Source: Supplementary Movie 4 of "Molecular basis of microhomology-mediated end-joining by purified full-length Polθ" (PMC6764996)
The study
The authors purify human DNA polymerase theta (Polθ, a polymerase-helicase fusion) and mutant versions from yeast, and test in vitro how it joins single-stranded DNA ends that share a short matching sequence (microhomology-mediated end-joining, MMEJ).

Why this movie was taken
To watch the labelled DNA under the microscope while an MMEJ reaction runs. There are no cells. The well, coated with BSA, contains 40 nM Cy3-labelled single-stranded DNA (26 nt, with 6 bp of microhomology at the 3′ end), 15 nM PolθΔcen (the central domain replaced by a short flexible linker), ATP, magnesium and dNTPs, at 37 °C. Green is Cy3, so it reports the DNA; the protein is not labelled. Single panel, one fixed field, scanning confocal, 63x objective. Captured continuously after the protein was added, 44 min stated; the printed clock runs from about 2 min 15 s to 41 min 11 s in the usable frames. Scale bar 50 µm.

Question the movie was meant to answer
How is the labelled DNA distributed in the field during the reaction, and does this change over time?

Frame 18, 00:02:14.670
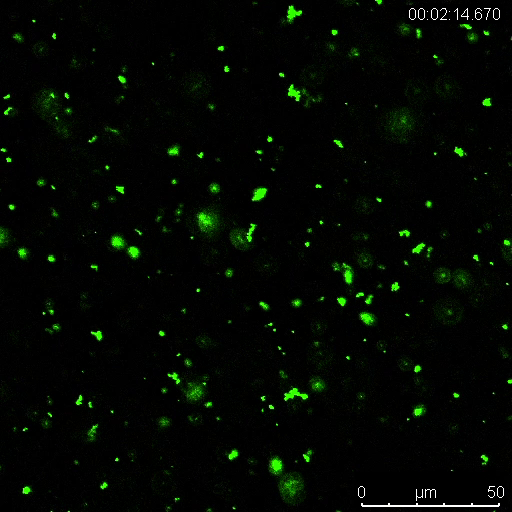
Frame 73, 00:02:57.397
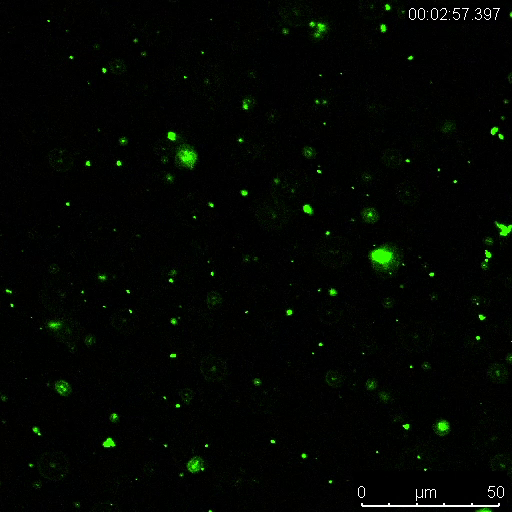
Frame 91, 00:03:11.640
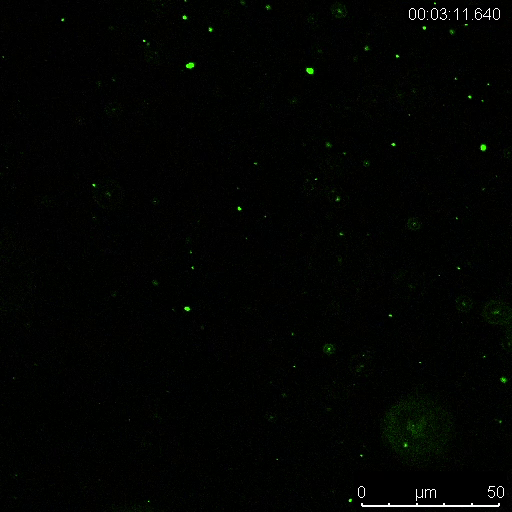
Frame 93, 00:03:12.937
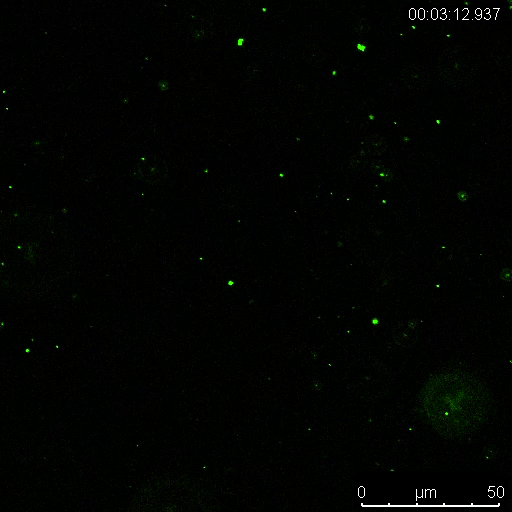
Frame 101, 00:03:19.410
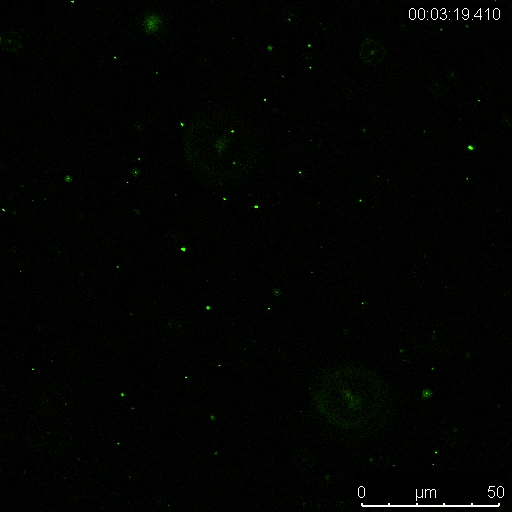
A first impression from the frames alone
Early DNA particles may be very dilute, open gels, or were pre-concentrated when the protein was added. The frames show that particles of about 1-2 µm and larger branched clumps already exist just after 2 min. From the stated 40 nM, there are about 24 DNA molecules per µm³. If the field is about 185 µm wide, the optical section about 2 µm thick (my assumption) and roughly 100-200 particles share all the DNA (by-eye count), each holds only about 10^4 DNAs. Established collision theory, with 15 nM protein sticking at every diffusive encounter, also gives clusters of about 10^4 proteins by 2 min. Spread through a 2 µm sphere, that is only micromolar DNA, so the specks would be mostly water. Such light particles should barely settle in minutes, which would weaken settling as an explanation for changing clump size. If the particles are dense instead, uniform mixing cannot account for them, and they probably formed where concentrated protein first met DNA, or existed in the protein stock. Either answer would change how this gel is pictured.

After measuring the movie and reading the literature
DNA specks may predate full mixing; density unknown
DNA specks a micrometre or more across in the image are present from the first frame; one sister movie starts with a brief patchy edge of specks that suggests incomplete mixing, but how watery the specks are, and how they formed, cannot be told from these recordings.

DNA specks and branched clumps are already present when Movie 4 opens at 2:01, and at the first frame of 3 of 3 sister movies opened. In Movie 4's sampled frames 1-55 there are 131-207 per field, medians 1.2-1.8 µm, largest 6-9 µm. The observation stands.

What cannot be settled comes first. No recording calibrates brightness, images protein, or compares pre-mixed with dropped-in protein. Particle density and origin are therefore untested.

The reader's budget is arithmetically right: about 10^4 DNAs each and low-micromolar DNA. But it assumes one slice is typical. As fluid streams past at about 13 µm/s, counts fall from 207 to 35 within about a minute and the answer changes several-fold. Clipping hides brightness and enlarges small specks. By my calculation, a few thousand proteins at the paper's simulated 5% packing would occupy only about 0.3 µm. So a micromolar, 2 µm watery gel is not shown; nor is it excluded.

The pre-concentration branch has one suggestive event. Movie 2, the only movie starting at clock zero, opens with a zone 2.1-2.6 times richer in specks, in 5 of 7 sampled frames, against 0 of 39 later Movie 2 frames as strong. Its edge moves with the fluid in 14 of 16 analysis settings, under a level background. Against this, the edge ran 2-31% ahead of the fluid, two settings failed, small specks could not be tracked, and 0 of 43 Movie 4 frames show a comparable front. An optical edge remains possible. Later in Movie 2, counts halve more slowly than perfect sticking predicts with a thin section, but a 10 µm section nearly removes the gap.

Consistent settling was not detected at 2-15 min. The control responded for 12 of 21 objects, so this is only a partial test, and vertical flow could mask sinking.

The paper already contains most of the biology: PolθΔcen forms 100-500 nm multimers without DNA, open networks appear by electron microscopy, protein is added on the microscope, and the authors propose low-density complexes while admitting they lack density measurements. FUS, which aggregates on pipetting at 100 nM, is the nearest outside precedent opened.

Verdict: observation confirmed; interpretation partly supported. Multimers brought in or formed at first contact are somewhat favoured (about 55%, inferred). What is new is small: one uneven start in one movie, and a warning that the budget depends on the patch imaged. A pre-mixed or slow-addition control with calibrated brightness would decide.

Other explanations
(1) Dilute open gel grown from a uniformly mixed solution: 20%. For: branched clumps, paper's open-network EM and model (Fig. 7c), little detected vertical motion. Against: 1 patchy start in Movie 2, uneven Movie 4 field. Needed test: calibrated brightness; not available. At the paper's simulated 5% protein occupancy, about 3,000 proteins (15 nM over 200 particles) fit in about 0.3 µm (my calculation), which could look larger when blurred and clipped. That is still 95% solvent. Open and pre-concentrated are compatible, not alternatives.
(2) Protein aggregation caused by pipetting or dilution: 35%, overlapping the best explanation. FUS does this at 100 nM. Authors cite ATP, detergent and near-complete end-joining, which does not exclude it.
(3) Settling enriching the focal plane by 2 min: 10-15%. A check finds no consistent sinking, but rising fluid could mask it and the control was partial.
(4) Clipping and blur enlarge small specks and hide density: certain to contribute, size unknown.
(5) The Movie 2 front is a tilted focal layer or other optical edge: 20%. For: edge slightly outruns the fluid; a moving band exists late in Movie 4. Against: level background, same direction as fluid.

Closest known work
Nearest: PMC6764996 (source, opened): same particles, open low-density complexes and DNA-free multimers already proposed. Left as new: one brief uneven start in Movie 2, and that the mass budget depends strongly on which patch of fluid is imaged. PMC8096841 (opened, passages): FUS at 100 nM aggregates within a minute of pipetting; different protein, shear rather than incomplete mixing. PMC10113159 (opened, passages): RPA-ssDNA droplets enriching ssDNA; liquid rather than branched. PMC4671958 (opened, passages): Polθ helicase domain tetramer in solution. PMC9023281, PMC12222517 (opened, keyword passages only): no particle discussion found under those words. PMC12848948 (search abstract only): RAD52 phase separation. Six searches returned no mass budget of Polθ particles.

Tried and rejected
Movie 2's fading background as a free-DNA gauge: it falls 12.5 to 2.4 (about 54 s) but rises to about 6.4 after 8 min while speck peaks fall, and small specks gain only about 8% as it fades; uptake, bleaching and focus are not separable. Tracking small specks on each side of the front failed. An earlier four-frame null (max 4.7) was too small; the wider test gives a max of 15.5 in Movie 2. Front fits at the lowest threshold and angles 50 and 55 degrees failed. First registration call failed on a library argument. Simulation movies were not opened.

